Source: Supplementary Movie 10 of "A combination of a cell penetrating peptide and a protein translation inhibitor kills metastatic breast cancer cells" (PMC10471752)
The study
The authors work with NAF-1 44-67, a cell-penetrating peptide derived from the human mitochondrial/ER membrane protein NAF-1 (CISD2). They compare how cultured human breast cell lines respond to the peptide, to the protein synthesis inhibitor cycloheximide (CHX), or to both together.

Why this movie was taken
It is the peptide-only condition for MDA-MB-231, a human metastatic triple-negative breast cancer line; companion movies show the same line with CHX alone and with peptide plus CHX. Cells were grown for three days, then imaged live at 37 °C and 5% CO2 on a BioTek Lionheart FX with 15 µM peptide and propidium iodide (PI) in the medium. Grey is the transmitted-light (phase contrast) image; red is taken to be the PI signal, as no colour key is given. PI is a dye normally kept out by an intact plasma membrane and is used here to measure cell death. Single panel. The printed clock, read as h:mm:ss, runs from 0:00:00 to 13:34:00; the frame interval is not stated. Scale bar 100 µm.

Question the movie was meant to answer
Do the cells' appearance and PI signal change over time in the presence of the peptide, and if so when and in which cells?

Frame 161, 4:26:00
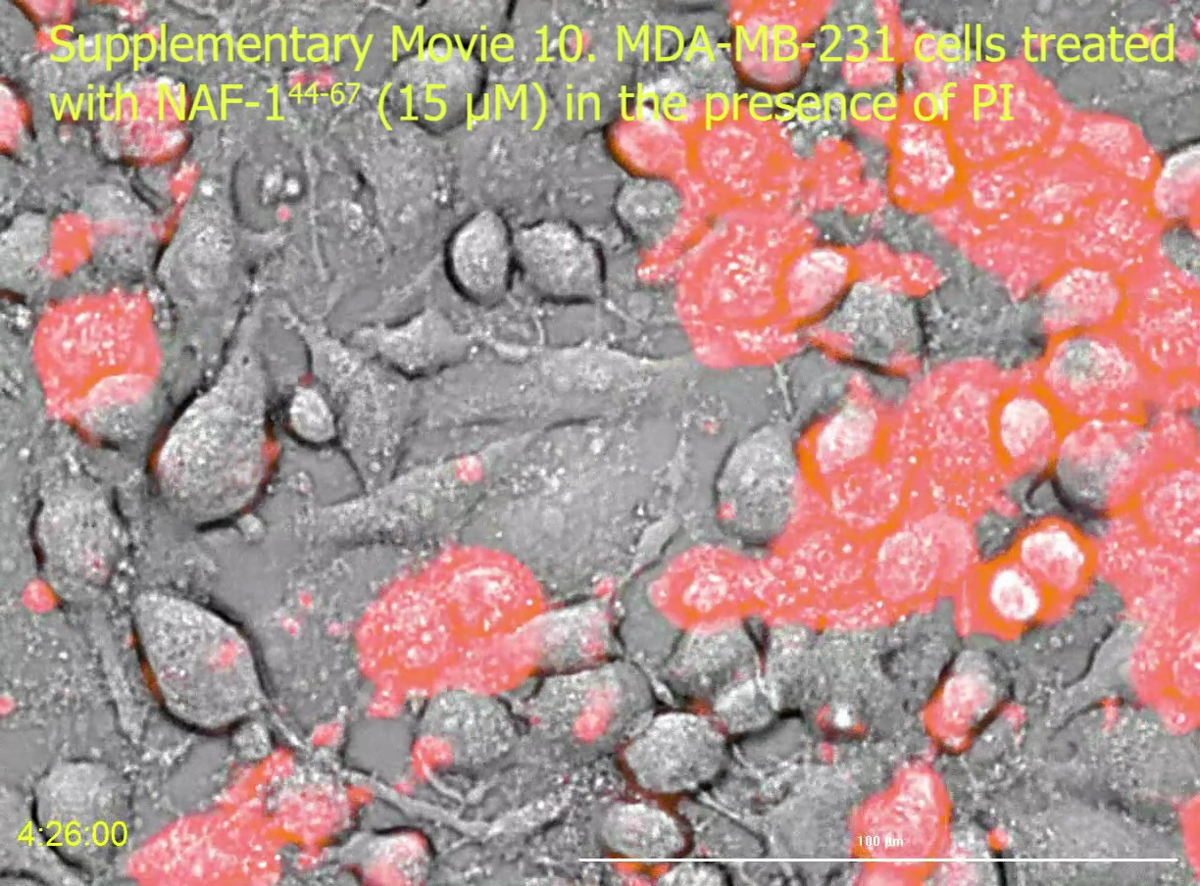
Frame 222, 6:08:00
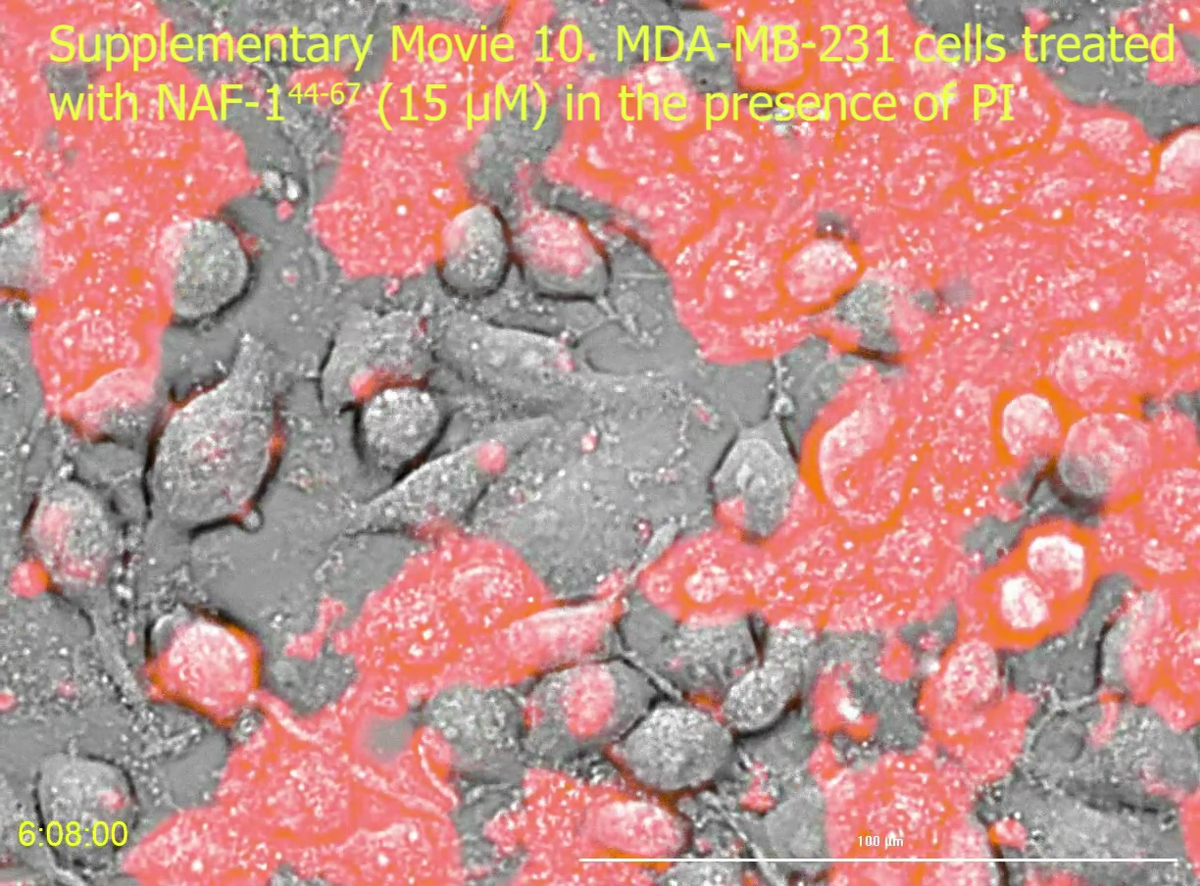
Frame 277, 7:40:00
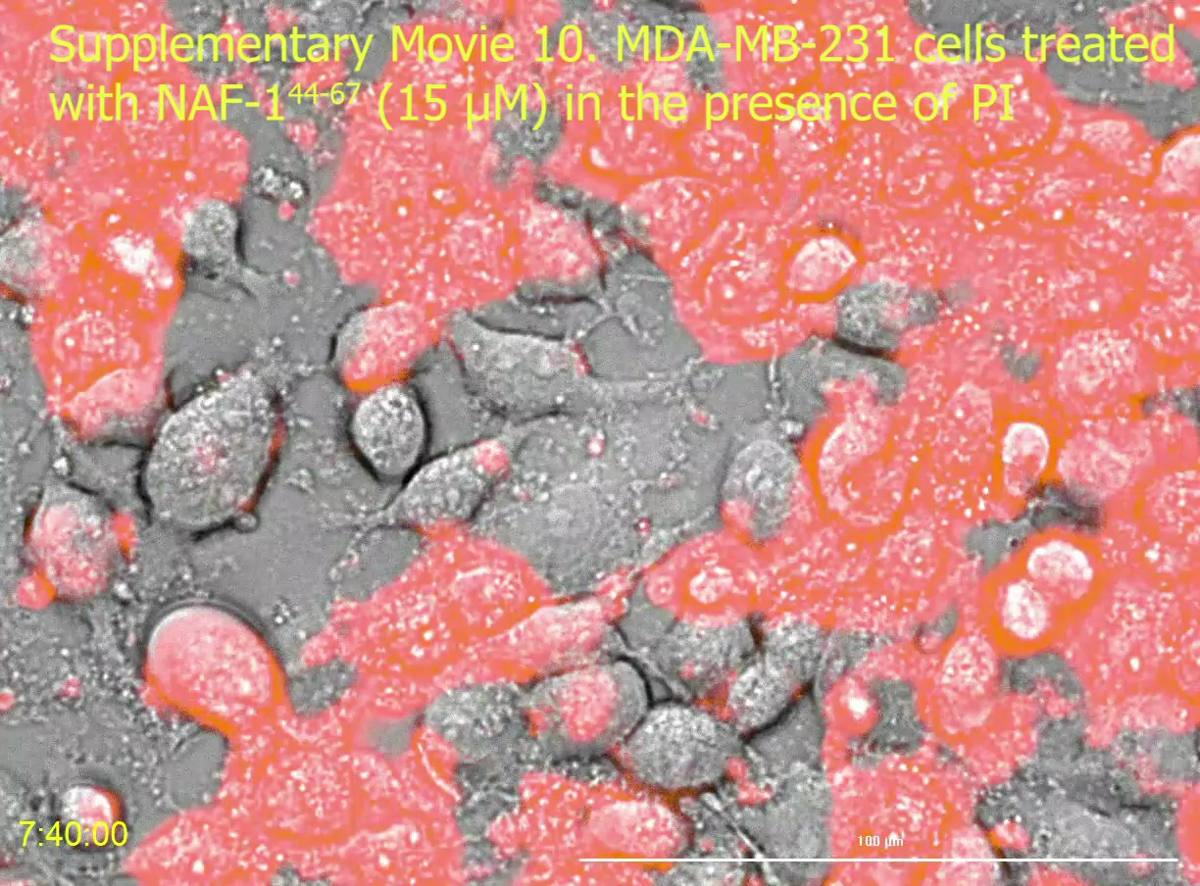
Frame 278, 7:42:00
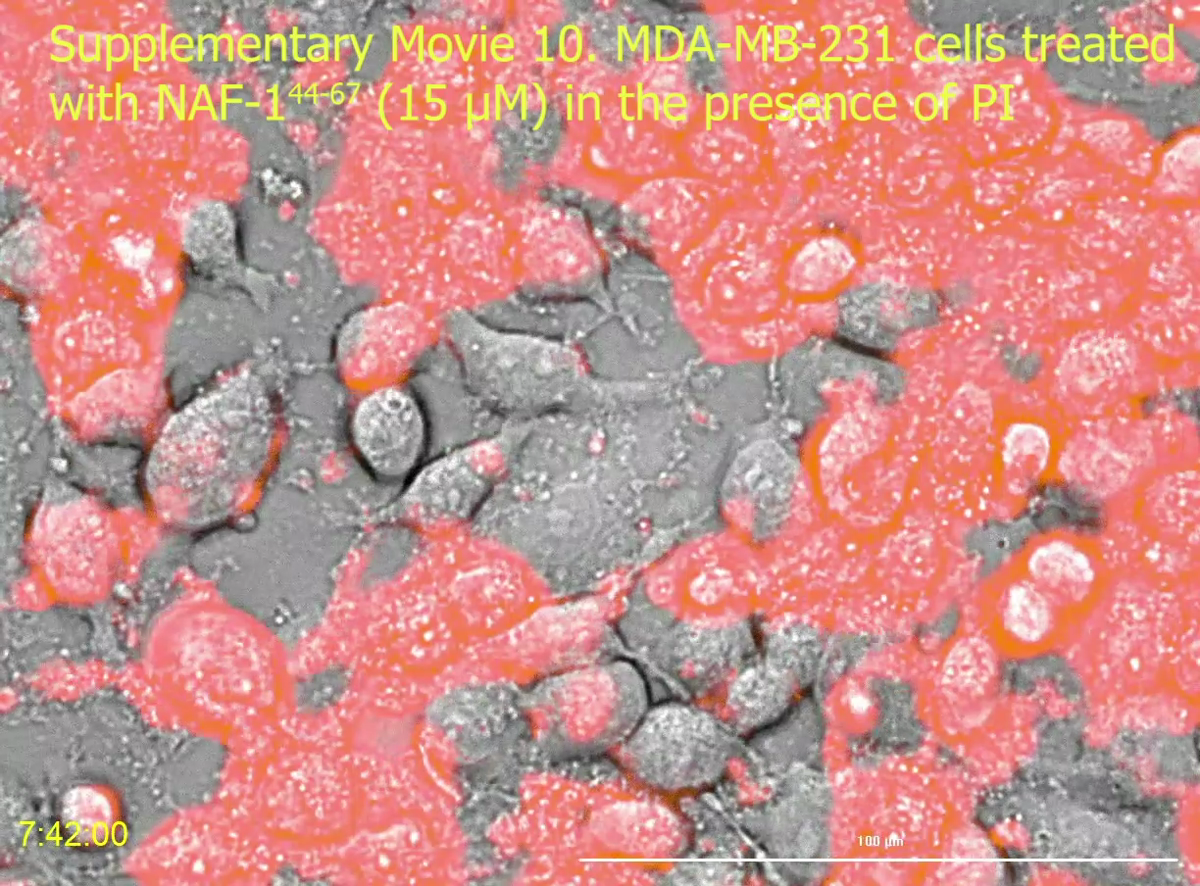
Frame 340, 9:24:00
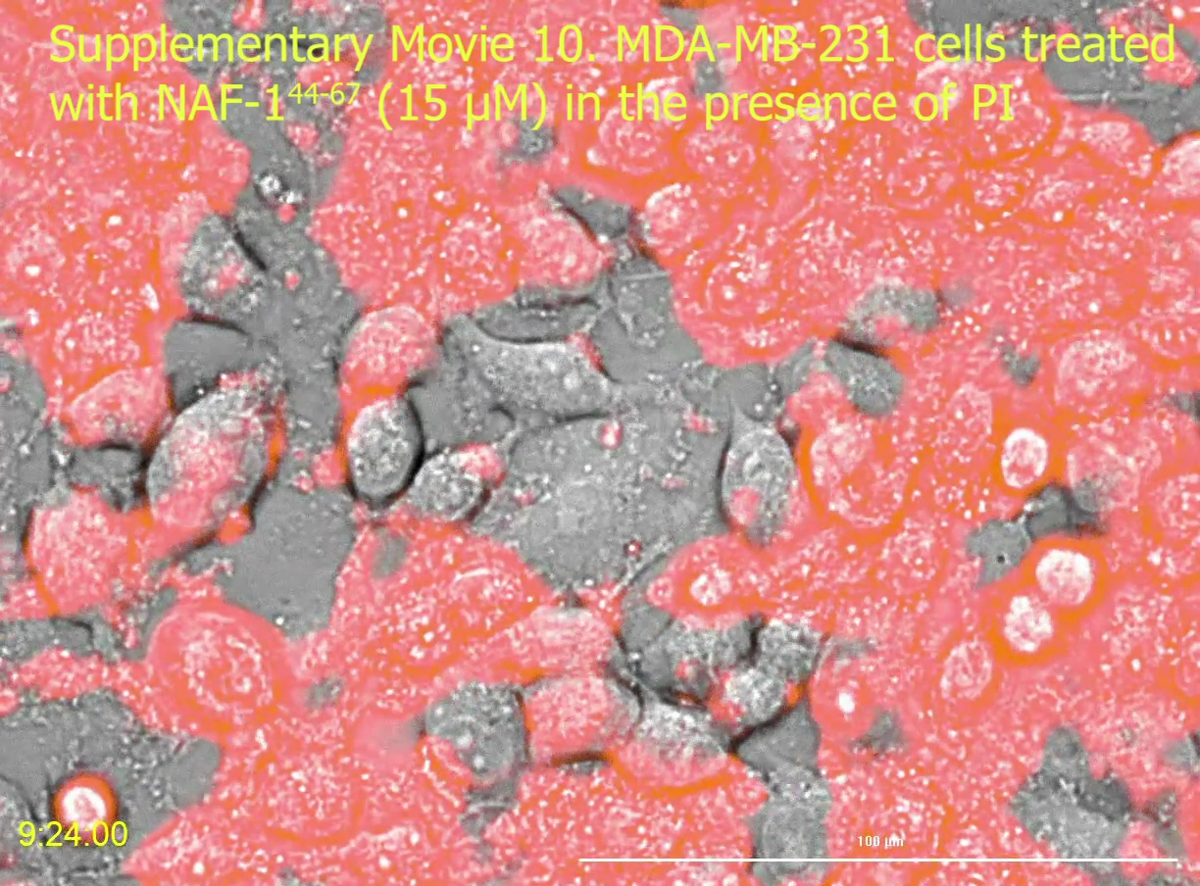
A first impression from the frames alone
A flattened, dye-filled cell becomes a smooth rim-bright sphere hours later. Seen: the cell is intact with a strong phase halo at frame 126. By frames 140-154 it has a PI cap and has lost its halo, yet one side stays unstained for hours. It fills around frames 335-377, and from about 391 its outline becomes circular, with a bright curved rim by 475-489. The notes treat spreading and dulling as the endpoint, and this cell seems to run the other way. Known: an envelope leaky to small dyes can still swell if it retains large solutes. Inference: a residual envelope may reseal or inflate, or a cortex may recoil on detaching. It also appears to lose phase contrast before full PI filling, the reverse of the dome cells. Overlap with a neighbour's dead sheet is the main alternative.

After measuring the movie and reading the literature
One cell rounds up late among dying neighbours
One cell in a dying culture slowly loses edge contrast, then moves about 7 µm and contracts into a rounder, sharper outline; whether its membrane was already leaky by then cannot be read, because the dye display is saturated.

The test that matters cannot be run: this cell's own PI level is hidden by a saturated overlay, so whether it was leaky when it re-rounded is unknown.

What is seen, in one cell, is real. The blue channel keeps the grey image under the red. There, one continuous outline has edge contrast 64.6 at frames 120-224, 45.8 at 280-370 and 59.4 at 403-487. Its shape loosens slightly and rounds again, and its centre moves 6.6 µm. A flat dead neighbour stays at 43-51, so focus is not the cause.

Three parts of the first account change. The halo was not lost by 140-154; it turned orange on screen and persisted to about 224. The sphere is not inflated: projected area ends about 10% below the first round state and 16% below the loose state. And the main dye fill is earlier, frames 249-285 rather than 335-377.

Two explanations are close. In the first, a late responder contracts before collapse. Three of five comparison cells in this field, picked by eye, shrink and sharpen late; two of those are mostly red. Two of two tracked neighbours that collapse lose contrast as a step, which the target never does. The first red enters from beside red cells.

In the second, the cell became permeable slowly and its cortex recoiled or was pulled later. I had argued that the red belonged to neighbours. A further test went against that for the main fill: as the cell filled, red in the adjacent gap fell, and the two are anticorrelated (r = -0.59). The fill also overlaps the slow contrast loss, and contrast then matches a dead cell's. The last refill does follow the left neighbour's collapse, but movement and spreading confound it. I hold the first at about 45% and the second at about 40%.

In other movies the full sequence is not shown. In Movie 12 one of four picked cells gave a usable rounding contour, and it was mostly grey. Movies 11 and 4 showed no such event in the frames sampled.

The paper plots pooled PI and mitochondrial TEM, not cell shape, and the passages read do not mention it. Gradual rounding in dying cultures is known, as is rounding before PI uptake. What might be new, rounding after dye entry, rests on one cell and needs unsaturated PI.

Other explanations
(1) The cell became permeable at about frames 249-300 without an abrupt collapse, and its remaining cortex later recoiled or contracted, or was pulled as neighbours collapsed. About 40%. For: timing of fill and contrast loss; 6.6 µm shift through the left (358-370) and lower (380-404) neighbour collapses. Against: P and T round too; the drop in contrast is slow, unlike 2 of 2 collapsing neighbours. Pulling was not tested.
(2) Resealing or osmotic re-inflation. About 7%. Against: projected area falls. Not excluded: volume unmeasured.
(3) A different cell uncovered. About 3%: contour continuous.
(4) Focus drift. About 2%: adjacent dead cell stays at 43-51, field sharpness steady.
(5) Display artefact alone. About 3%: explains the 'lost halo' at 140-154, but not the dip and recovery in blue.

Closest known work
Nearest, opened: PMC6994697 (passages). Same: time-lapse of dying cultures with PI, gradual rounding and loss of surface contact 'relatively often' with non-staurosporine treatments, apoptotic PI onset delayed behind caspase. Different: prostate lines, other drugs. Left as new: only the possible order, dye first and rounding after, in 1 cell, unproven. PMC10987646 (passages): ferroptotic rounding/swelling precedes PI uptake and rupture, ballooning lost on rupture. Different: macrophages and fibroblasts; projected area here falls. PMC11947162 (abstract only): ferroptosis spreads between touching cells. PMC6491720 (abstract only): annexin A7/ESCRT-III repair in invasive breast cancer cells. PMC10471752: source.

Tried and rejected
My first claim that most of the red on this cell is neighbours' signal: not supported for the main fill at 249-285, so narrowed to the first entry and last refill. Receding red as proof of neighbour signal: dropped, since it recedes at a fixed position too but less (0.83 to 0.50), and the gap did not change with it at 334-352. Refill at 358-373 is also confounded by the collapsed neighbour spreading into the gap and by the cell's own movement. A 20% shrinkage figure: reduced to 10-16%. Core texture as a lysis marker: not discriminating. Drift and focus: rejected. Contours of U (Movie 10) and b, c, d (Movie 12) were unreliable.

